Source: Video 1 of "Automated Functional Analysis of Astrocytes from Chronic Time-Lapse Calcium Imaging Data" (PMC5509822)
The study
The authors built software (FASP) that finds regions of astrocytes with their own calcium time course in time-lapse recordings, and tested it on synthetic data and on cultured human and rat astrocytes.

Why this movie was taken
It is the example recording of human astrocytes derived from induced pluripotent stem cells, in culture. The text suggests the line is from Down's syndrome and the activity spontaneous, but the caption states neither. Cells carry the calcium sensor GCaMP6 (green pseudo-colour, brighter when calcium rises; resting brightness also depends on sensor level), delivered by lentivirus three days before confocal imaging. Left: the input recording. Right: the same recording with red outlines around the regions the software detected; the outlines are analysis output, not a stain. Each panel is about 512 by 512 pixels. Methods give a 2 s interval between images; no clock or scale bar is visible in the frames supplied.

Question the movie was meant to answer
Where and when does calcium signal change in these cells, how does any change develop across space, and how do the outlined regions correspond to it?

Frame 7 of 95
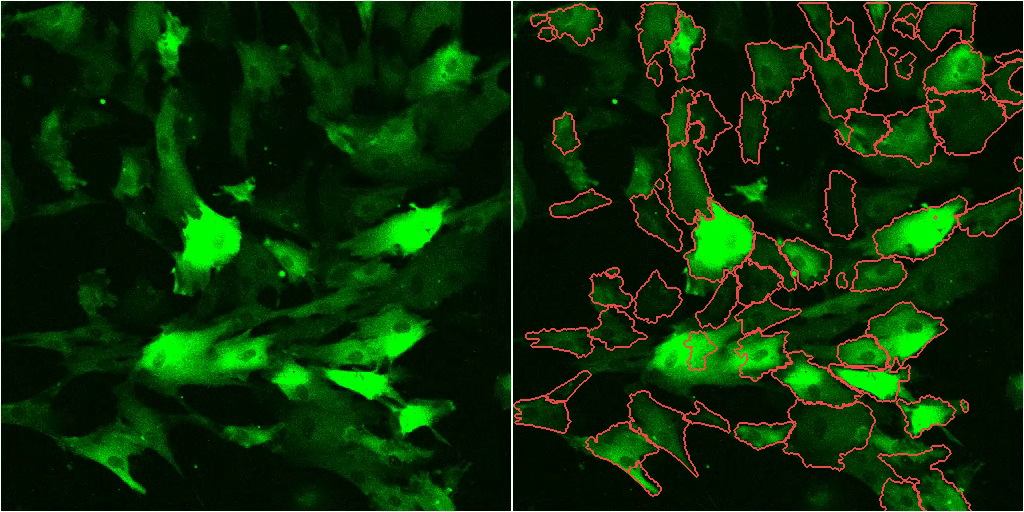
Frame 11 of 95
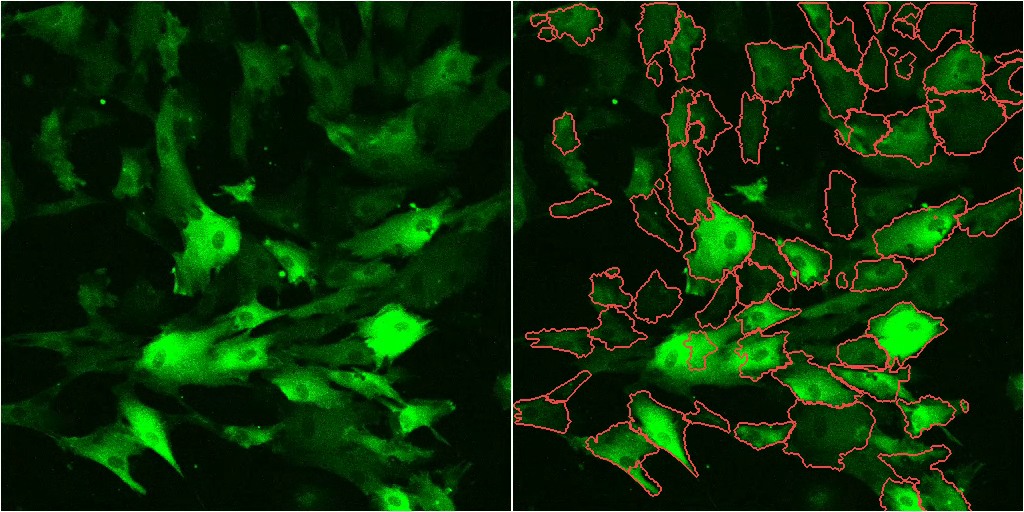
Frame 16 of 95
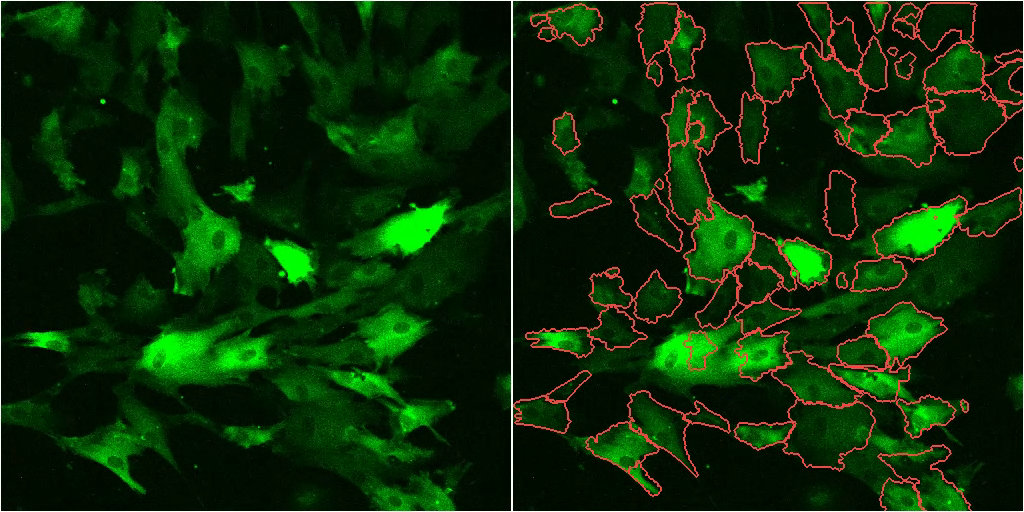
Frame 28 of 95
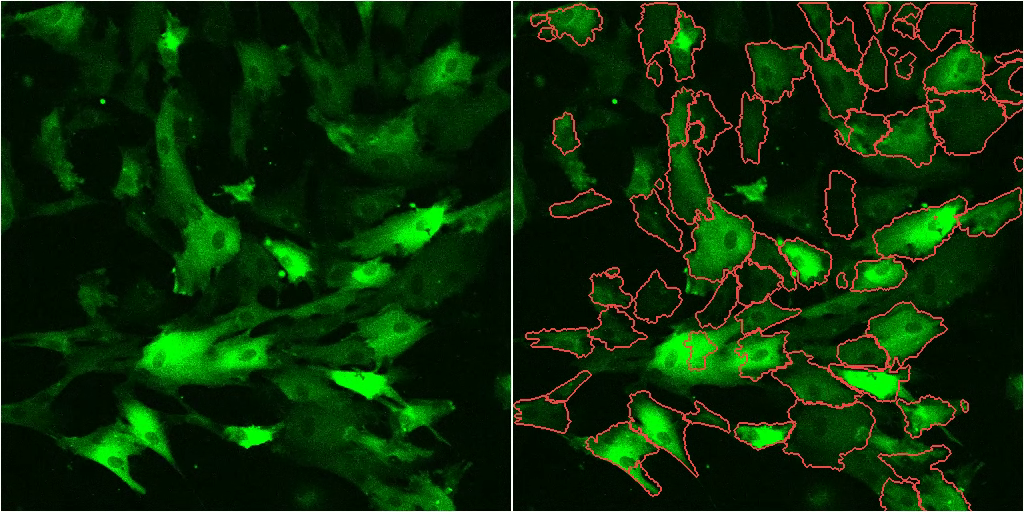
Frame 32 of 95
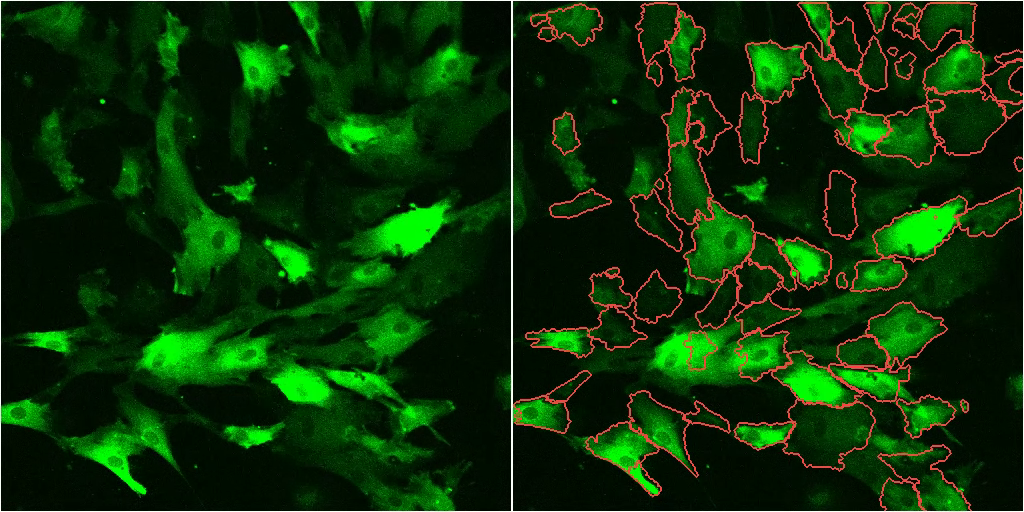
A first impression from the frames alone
A neighbouring pair drifts from a short lag to near half-cycle alternation, then appears to hold it. Seen: the neighbour's lag behind the tapered cell grows from about 4 s to almost 12 s over six cycles, then stays near 11 s for three. Its wave always starts at the end away from the tapered cell. Free-running oscillators with fixed, different periods should keep drifting. Inference: inhibitory or delayed coupling could stabilise alternation, for example transient desensitisation of shared purinergic input or depletion of a common signal. A small change in either cell's period would look the same. Anti-phase locking would differ from the usual picture of astrocyte coupling, in which a rise recruits its neighbour.

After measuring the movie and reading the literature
Two neighbouring cells drift, then briefly alternate
In one pair of neighbouring human astrocytes, one cell slips from following closely behind the other to alternating with it for the last four of eight pulses, but some well-separated pairs in the same dish show nearly as steady stretches, so the movie cannot say whether the two influence each other.

Whether these two cells influence each other cannot be tested here: nothing was perturbed, and the plateau lasts four cycles of one pair. What can be seen is the timing.

Two neighbouring astrocytes near the lower centre pulse repeatedly. The tapered cell (T) is nearly clock-like, one pulse per 11.1 frames, about 22 s. Its left neighbour (N) starts slower. N follows T by 5.2, 5.7, 6.7, 8.9, 11.2, 12.1, 12.2 and 11.6 s in eight cycles. The observation is therefore correct: the lag grows from a fifth of a cycle to half, then stays there in the last four of eight cycles. It survives every threshold tried and a second encoding of the same recording, and the field does not drift. N's wave begins at the end away from T in eight of eight cycles, so no wave is seen crossing from T into N.

T did not change; N sped up, from intervals near 11.9 frames to 11.1. One-way locking would do that, and so would a cell whose own period varies.

The dish supplies a rough control. Among 12 similar-period pairs more than 100 pixels apart, with duplicates merged, four hold phase within a tenth of a cycle for four events in at least one reference direction, and two in both. One stays near half-cycle for five events and then slips. Plateaus of this sort thus occur between well-separated cells.

Several measurements go the other way. None of the 12 is as tight as this pair. Shuffling each cell's own intervals gives so flat an ending in 1.3% of trials and so flat a stretch anywhere in 6.0%; a renewal simulation gives 4.3% and 15.8%, and 1.0% if half-cycle is also demanded. A simulated lock reproduces the plateau in 16-21% of runs against 5% without one. Before allowing for the choice of this pair and of half-cycle after the fact, that favours locking by a factor of a few.

Other neighbours confuse matters: the bright cell on N's starting side fires just before N's shortest interval, and the cell right of T becomes active late. No independent repeat exists in the rat movies.

The source paper reports nothing on phase between these cells. Fig 3C plots touching units with changing lags, without claiming coupling; Fig 6 outlines this pair but traces only the cell below. Variable astrocyte rhythms and theoretical anti-phase coupling are in print.

My judgement, an inference: a real phase drift in one pair, with a pause too short to interpret. A longer recording, or perturbing one cell, would decide.

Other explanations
1. Coupling that stabilises alternation (inhibitory, delayed or shared-pool), about 17%. For: plateau near 0.5 held in 4 of 8 cycles; N's period moves to T's; tightest spread in the comparison; interval-shuffle 1.3-6.0%. Against: T shows no timing response to N, so the influence would have to be one-way; 4 of 12 far pairs plateau within 0.10. Simulated corrective lock gives so tight a plateau in 16-21% of runs against 5% for none, a likelihood ratio of about 3-4.
2. N sped up by other neighbours or a local common signal, about 12%. The right cell of the bright pair, on the upper-left side where N's waves start, fired once at about frame 76, just before N at 77.9 and N's shortest interval (10.48); the large cell below fired at 34.6 and 71.6; the cell right of T became active from about frame 63. Against: lag growth had slowed by cycles 5-6, before the bright cell fired. Single coincidences, untested.
3. Measurement artefact (clipping, compression, threshold), about 3%: excluded for the shape of the curve by the threshold sweep and the second encoding.
Also not excluded within the favoured reading: no true plateau, only slow drift with noise. Increments 0.24, 0.50, 1.11, 1.16 then 0.44, 0.04, -0.30 differ weakly (simulated contrast p 0.17 with N's observed variability, 0.048 with a smaller assumed one).

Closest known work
Nearest opened: PMC5509822 (source, opened). Same recording; Fig 3C shows three connected hiPSC units with changing lags, the same sort of behaviour. Left as new: the measured lag series of this one pair over eight cycles.
PMC2917103 (opened, passages): spontaneous calcium spikes in cultured astrocytes have variable intervals from single-channel noise. Same: variability arises within a cell. Differs: single cells, often more irregular than here, no pairs.
PMC3919711 (opened, passages): model of weakly electrically coupled relaxation oscillators with anti-phase states. Same: alternation from coupling is theoretically ordinary. Differs: neurons, simulation.
PMC5226819 (opened, one passage): defines phase locking between calcium-oscillating cells by the distribution of phase differences. Differs: gap-junction model; the passage does not deal with alternation.
PMC5317010 (opened, passages): fly-disc calcium oscillations coordinated by a regenerative signal and a refractory period. Differs: epithelium, recruitment.
PMC2928752 (opened): astrocyte wave model; no match for anti-phase terms.
Lead only, recalled and not found in searches: Ullah, Jung and Cornell-Bell 2006, anti-phase calcium oscillations in astrocytes via IP3 regeneration. If as remembered, astrocyte alternation is already described.

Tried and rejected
Artefact from clipping, threshold, codec or drift: rejected. Shared wobble of both periods: not significant. Wave crossing from T into N: not seen, N starts at the far end in 8 of 8 cycles. Cell at x,y 257,315 as N's pacemaker: phase wanders. Repeat in rat movies: no suitable oscillators. My first control count of 4 of 13 far pairs counted one cell twice (regions at 140,419 and 159,444); it was replaced by 4 of 12 deduplicated pairs, with the cut-off moved from 150 to 100 px. These pairs share cells, two include T or N, and physical contact was not traced for each, so they are not 12 independent tests. Only two near pairs remain (T-N, and N with the cell at 257,315), too few for a near-versus-far test.

